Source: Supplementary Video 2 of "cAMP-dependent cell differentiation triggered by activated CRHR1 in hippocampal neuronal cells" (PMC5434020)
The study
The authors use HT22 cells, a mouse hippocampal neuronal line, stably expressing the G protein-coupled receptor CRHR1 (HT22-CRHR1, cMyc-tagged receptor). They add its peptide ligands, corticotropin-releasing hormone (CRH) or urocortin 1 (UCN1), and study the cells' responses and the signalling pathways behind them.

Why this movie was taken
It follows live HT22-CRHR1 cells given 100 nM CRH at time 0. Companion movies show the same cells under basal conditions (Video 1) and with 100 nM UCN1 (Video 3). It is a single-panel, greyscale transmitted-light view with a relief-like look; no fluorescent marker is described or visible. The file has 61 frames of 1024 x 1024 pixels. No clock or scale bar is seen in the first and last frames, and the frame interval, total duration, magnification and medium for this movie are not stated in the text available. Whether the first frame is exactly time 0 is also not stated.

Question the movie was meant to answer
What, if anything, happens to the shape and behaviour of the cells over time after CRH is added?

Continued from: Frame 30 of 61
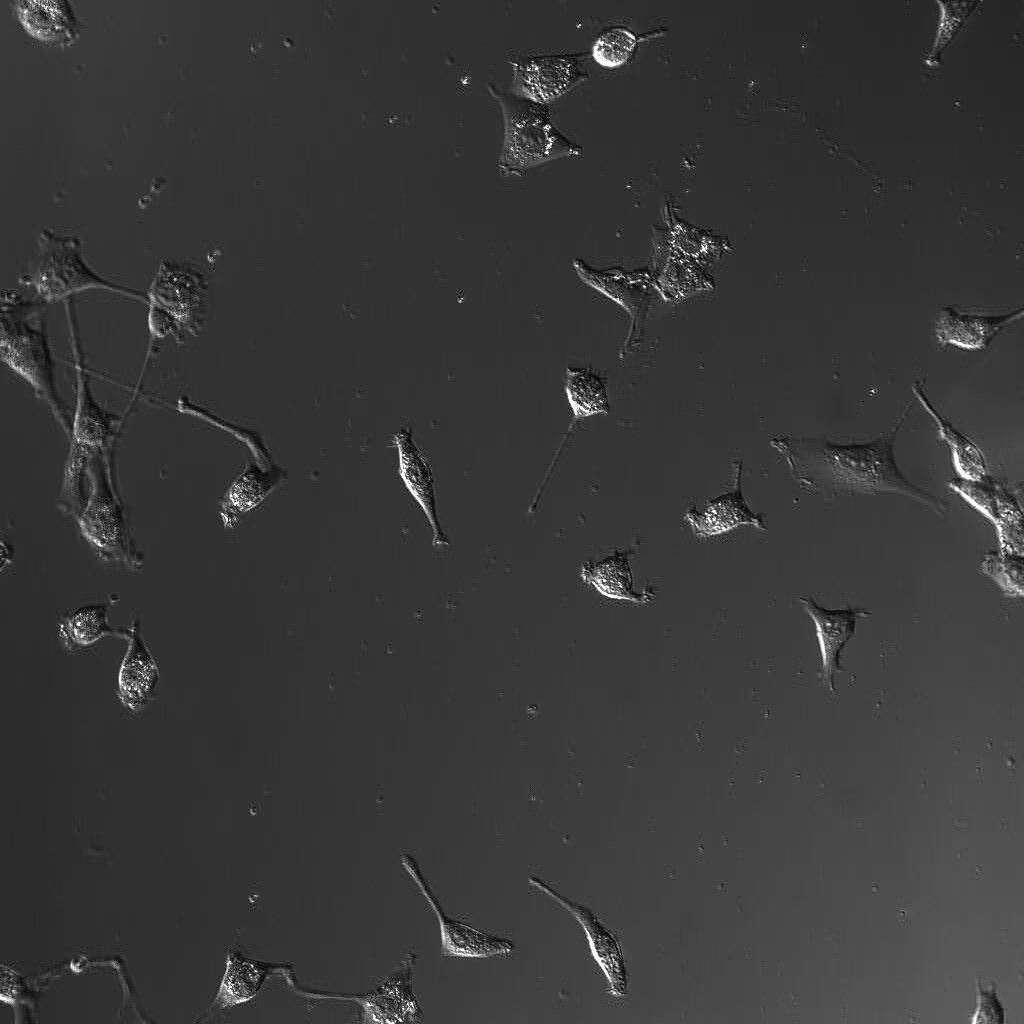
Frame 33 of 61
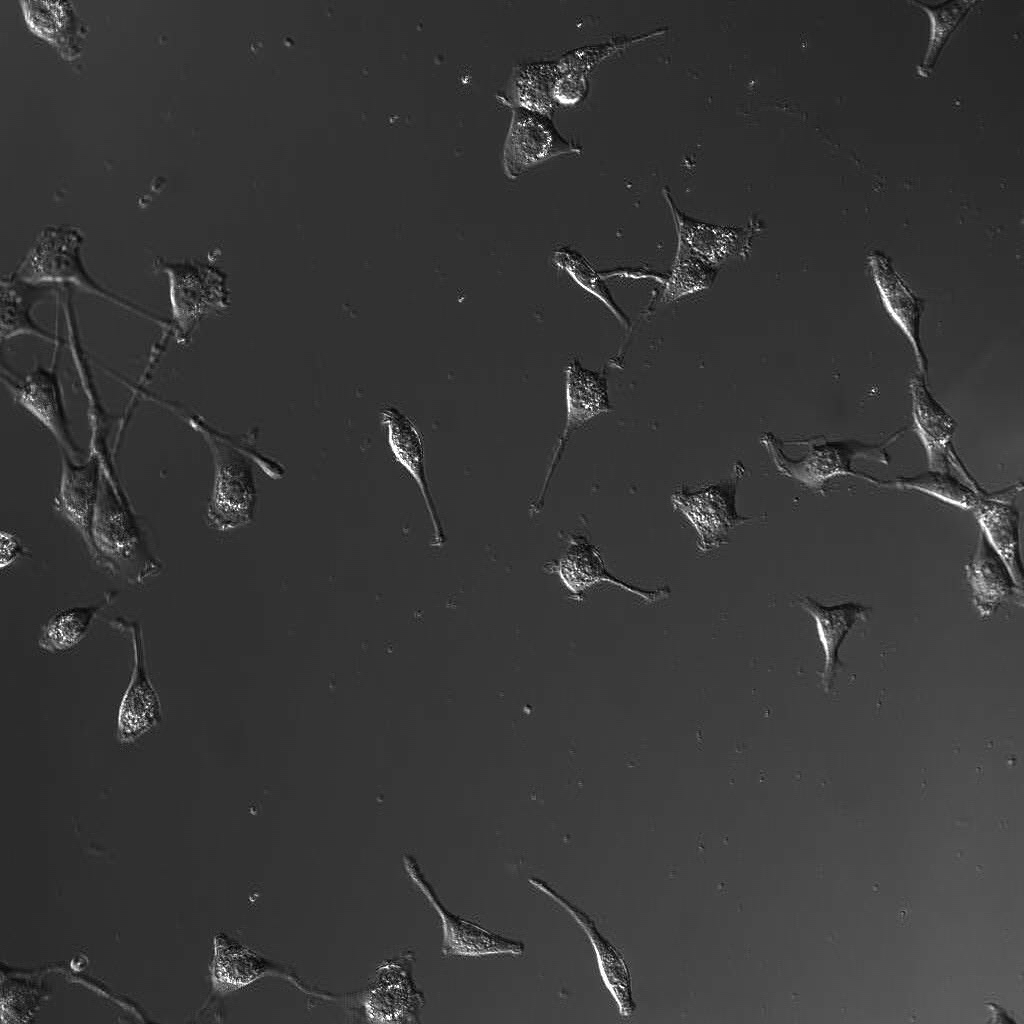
Mitosis and movement along existing contacts drive this interval, and process inheritance now has a second example. The rounded cell at the top is drawn against its neighbour and cleaves, confirming the suspected division. One daughter elongates along the old process while the other is still rounded, so a retained process can guide respreading.

At the right, the upper daughter's body advances into its inherited process. A crawling cell nearby drops its old tail, repolarises and becomes a spindle whose new tail meets that process, making a chain. The flat cell collapses its broad lamella into a compact body with narrow arms, but keeps its links; local actomyosin contraction could do this, as could preparation for division.

The products of the three-lobed division draw out threads as they part. The smallest becomes a spindle joined by a beaded strand to the larger ruffled body, which seems to hold two nuclei. This favours a mitosis with more than two products. Near the lower edge of this central group, a cell lengthens its tail mainly by moving its body away, though the tip also advances slightly, hinting at some active extension. The central anchored thread persists and thickens. None of this is yet a population-wide, CRH-timed response.

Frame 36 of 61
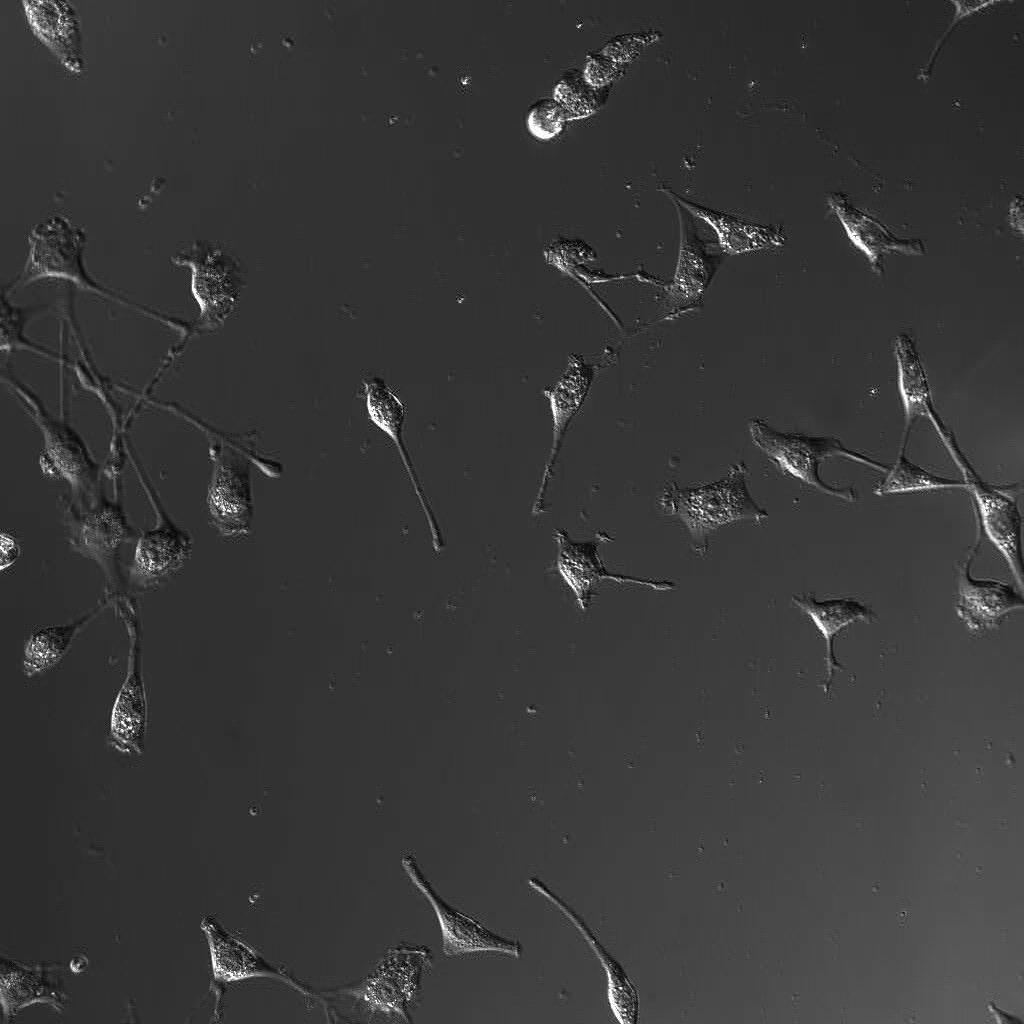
Crawling against fixed adhesions remains the main process-maker, and rear release the main process-remover. At the right, the upper spindle moves off and stretches its link to the chain. It then loses this tail within one frame, recoils into a compact body and re-elongates at a new angle. The cell below extends into the vacated space, drawing out two tails toward its neighbours. Left of centre, the spindle's body advances while its tail tip stays put, so the tail lengthens and thins.

The larger ruffled body separates into a pair of tapered cells still joined at a corner. With the small spindle beside them, one mitosis has now given three cells, so the three lobes probably marked a multipolar division; late separation of a daughter with two nuclei is also possible. The flat cell re-elongates without rounding, favouring local contraction over the division I had considered.

In the left-hand cluster, a cell pulls outward on a lengthening tether, while processes from the two cells below reach the cluster. The top group compacts into a chain ending in a bright sphere, probably a cell entering mitosis, though not yet cleaved. Some tails grow while others collapse, so a shared CRH-timed response remains undetected.

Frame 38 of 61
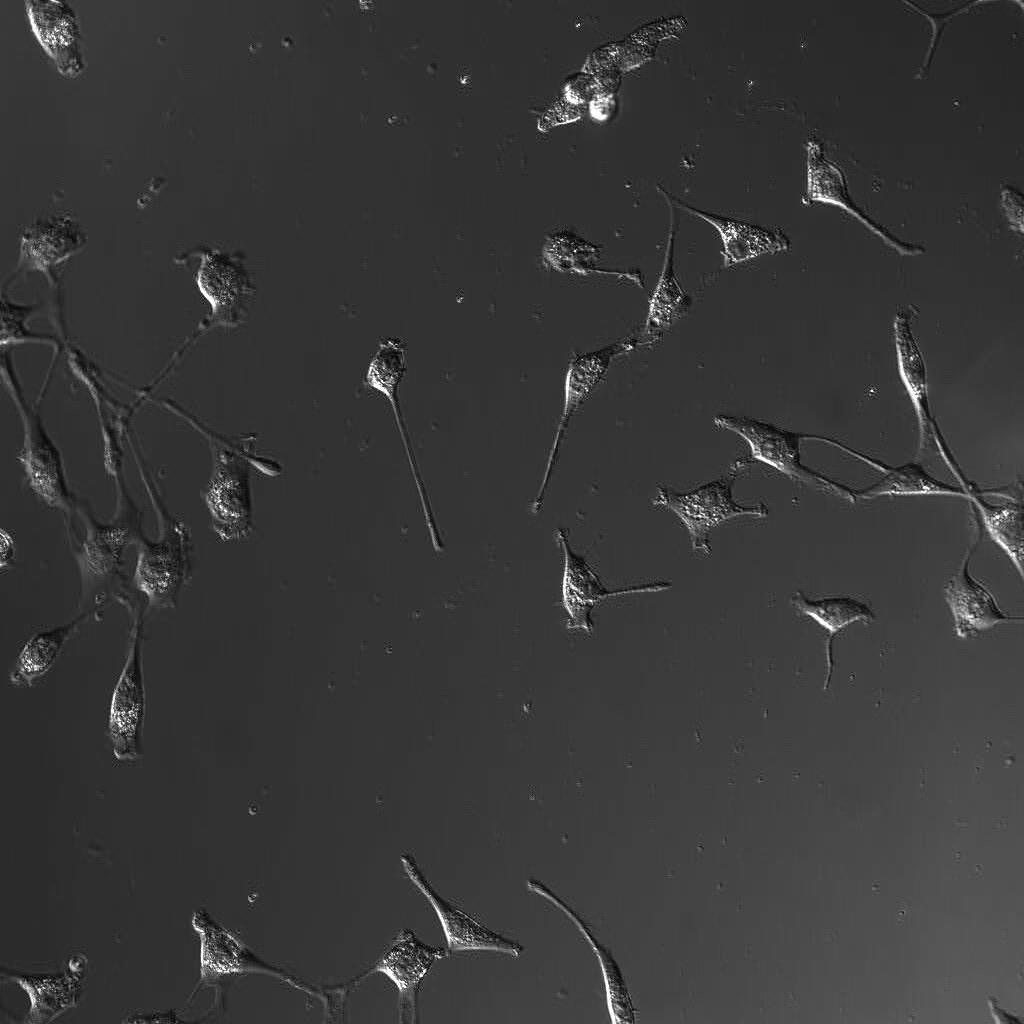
Body advance away from anchored tips is still lengthening tails, while division continues. The sphere in the top chain cleaves into two small rounded daughters, confirming the suspected mitosis, and a granular neighbour now extends beyond them. The spindle left of centre and the upper-right spindle both move off with their tail tips fixed, drawing out longer, thinner tails. The former ruffled pair separates until only thin tails meet at their shared anchored corner, and the lower cell's opposite end contacts the advancing central spindle.

At the right, the two-tailed cell keeps its lower tail tip in place while the neighbour's corner reaches out to it. This suggests local protrusion as well as body movement.

Links also fail quickly: the small cell beside the pair loses one of its two processes within a frame, as does the top cell of the left-hand cluster, probably through release of adhesion and contraction. Several long tails now coexist, but their different histories and these simultaneous losses do not establish a shared CRH-timed response.

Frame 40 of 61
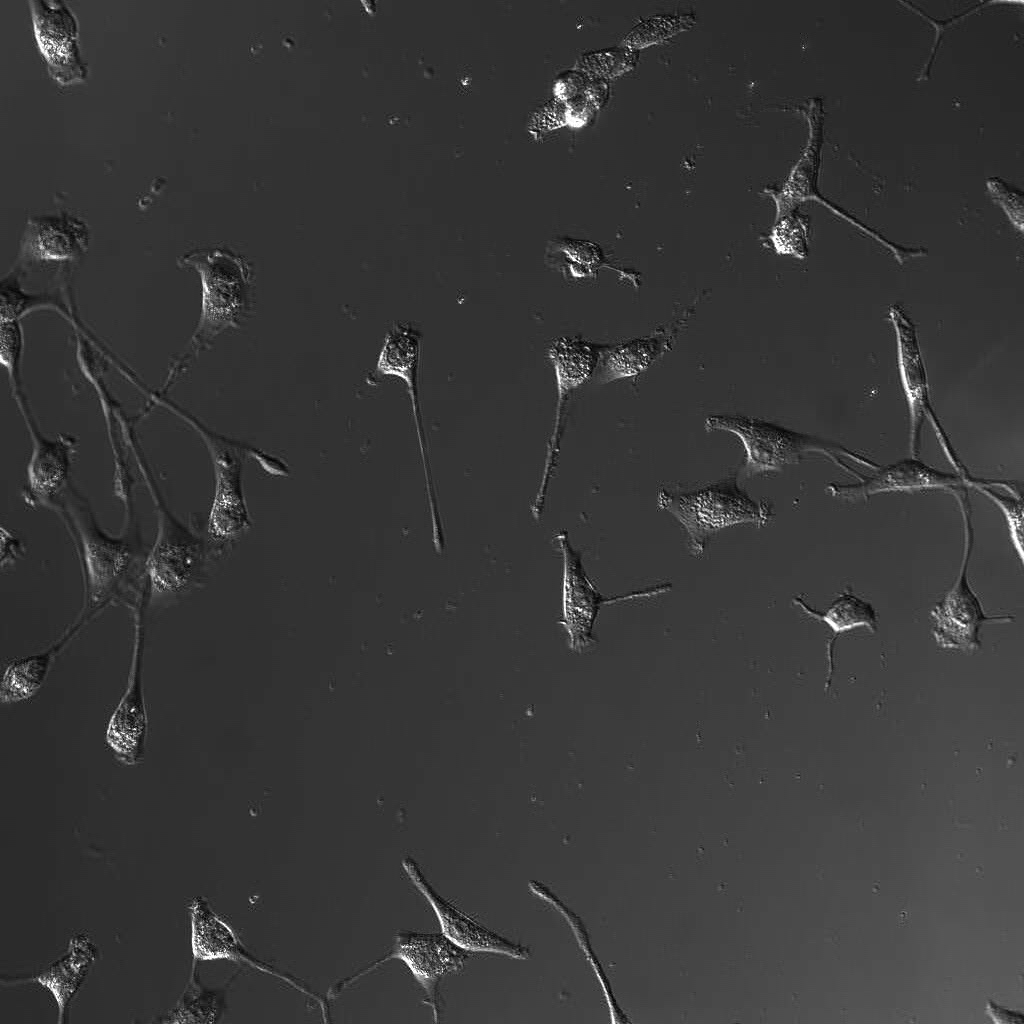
Rear release now ends the long tails of the former ruffled pair. Both first thin while meeting at their anchored corner, then disappear within one frame, probably when contractile tension overcomes adhesion there. The right-hand cell ends as a compact, granular body against the upper-right spindle, while its partner turns side-on against the central spindle with a beaded protrusion or remnant at its far end.

The upper-right spindle extends a long arm away from its old tail, whose tip stays anchored but splays, giving a three-armed shape. This looks more like active protrusion than passive drawing-out, though it is one cell.

At the right, the two-tailed cell loses its separate lower link: the two tails come together, freeing the neighbour's blunt corner, as its body flattens toward the star-shaped cell. Below, another cell moves away along a lengthening process. The top daughters remain rounded. Gains and losses still coincide, so no shared CRH-timed response is evident.

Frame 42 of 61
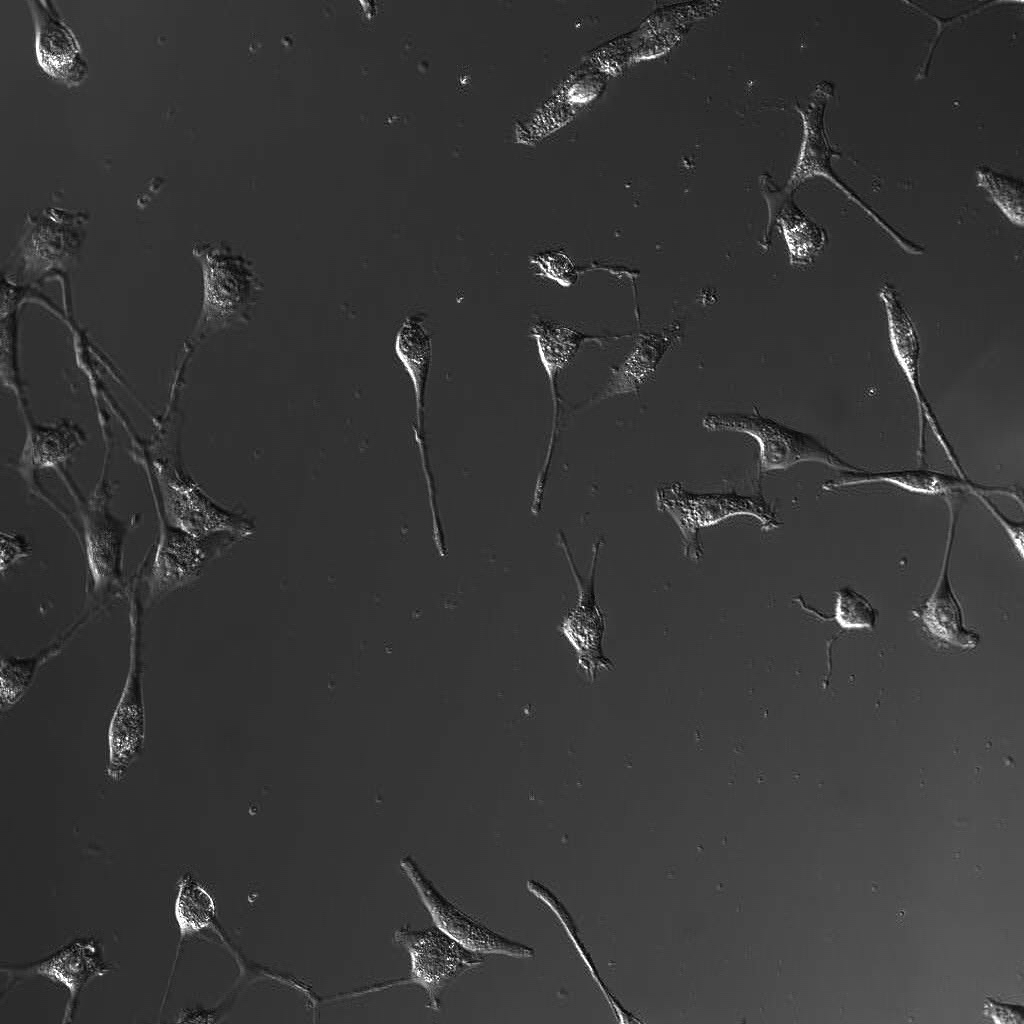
Cells are pulling apart while still attached at a few points, so contacts become threads and branched tails. The central spindle and its partner separate, opening a gap spanned by thin strands. The partner draws back from its beaded end, leaving a small blob there; a shed remnant or a tip still joined by a strand too thin to see are both possible. Above them, the small cell's process lengthens and bends sharply toward the partner through a fine thread, as if held at that corner while the body retreats; some active extension is possible.

Below, a cell loses its side process within one frame. As its body moves away, it draws out a forked tail, so even a branched, neurite-like form can arise largely from crawling. In the left-hand cluster, a cell abruptly releases its knob-tipped process and spreads against its neighbour.

The top daughters flatten into an elongating chain, one still partly rounded, consistent with post-mitotic readhesion. These separate histories still show no shared CRH-timed response.

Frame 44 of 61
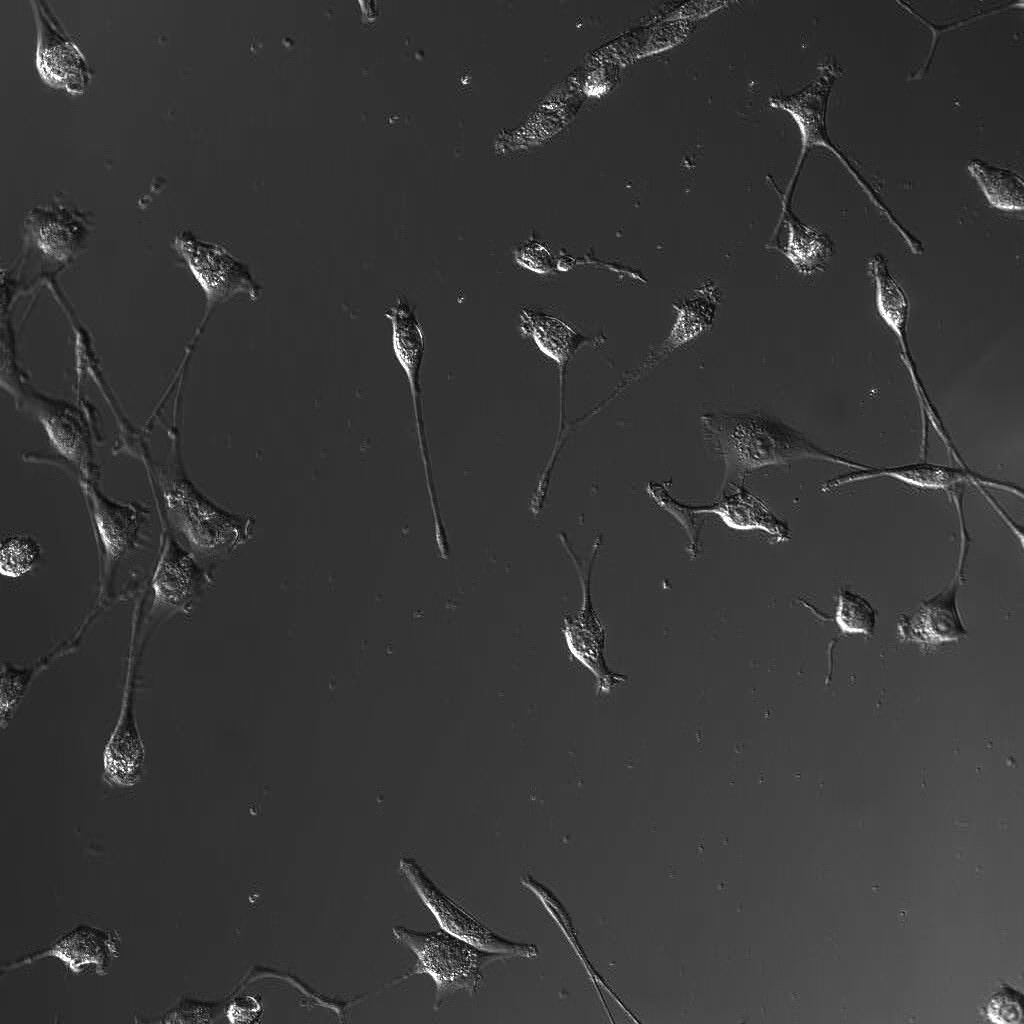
Crawling bodies are again turning shared attachments into branched, neurite-like shapes. The partner of the central spindle stretches toward the blob at its beaded end, then its body advances onto that spot, while its rear stays attached to the spindle's tail and is drawn into a long thread. The blob was therefore either still connected or a foothold that the cell regained.

The three-cornered cell beside the flat cell similarly shifts its body to one side, leaving a thin forked arm. At the upper right, the three-armed cell moves off and stretches its link to the compact neighbour. The flat cell instead fills the concavity beside its arm with a broad lamella, which suggests active protrusion.

Release continues: the small cell loses its fine thread, and a lower-left cell recoils along its process within one frame. A left-edge cell rounds up, probably for mitosis. There is still no shared CRH-timed response.

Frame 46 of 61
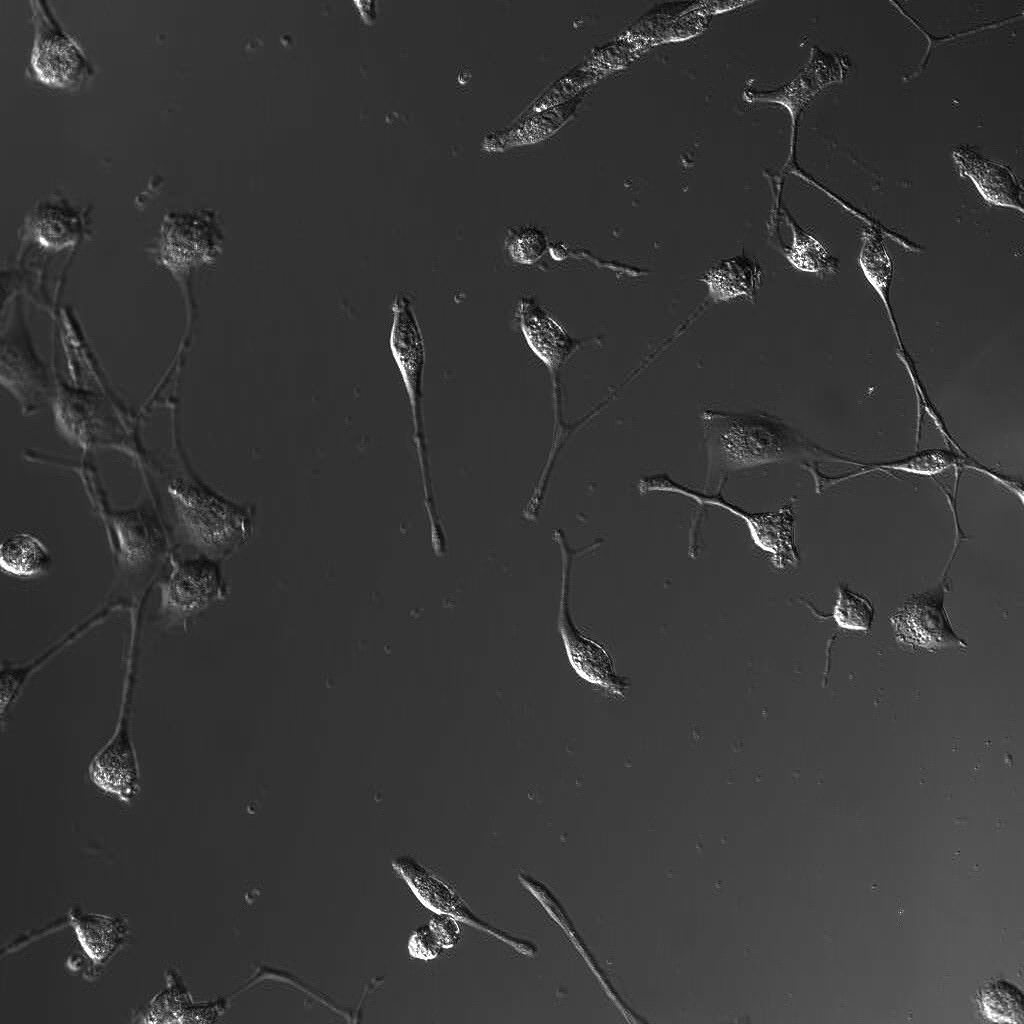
Body advance away from fixed adhesions is still making the branched shapes, while one division runs quickly. The star-shaped cell beneath the lower spindle withdraws its corners into a sphere within one frame and cleaves in the next. Its long link to the left fails as it rounds, leaving a forked process behind.

The three-cornered cell crawls away from its anchored forked arm, lengthening it as its front broadens into a ruffled fan. The central spindle's partner likewise advances and compacts, thinning its thread while its junction with the spindle's tail holds. At the upper right, the three-armed cell moves upward and its two rear arms are drawn into one shared stalk, so even a Y-shaped branch need not come from sprouting.

The small cell beside these rounds up but keeps its beaded process; mitotic entry and simple contraction are both possible. The left-edge sphere has not cleaved, so its suspected mitosis remains unproven. The top chain's rounded daughter flattens and elongates. A shared CRH-timed response is still not evident.

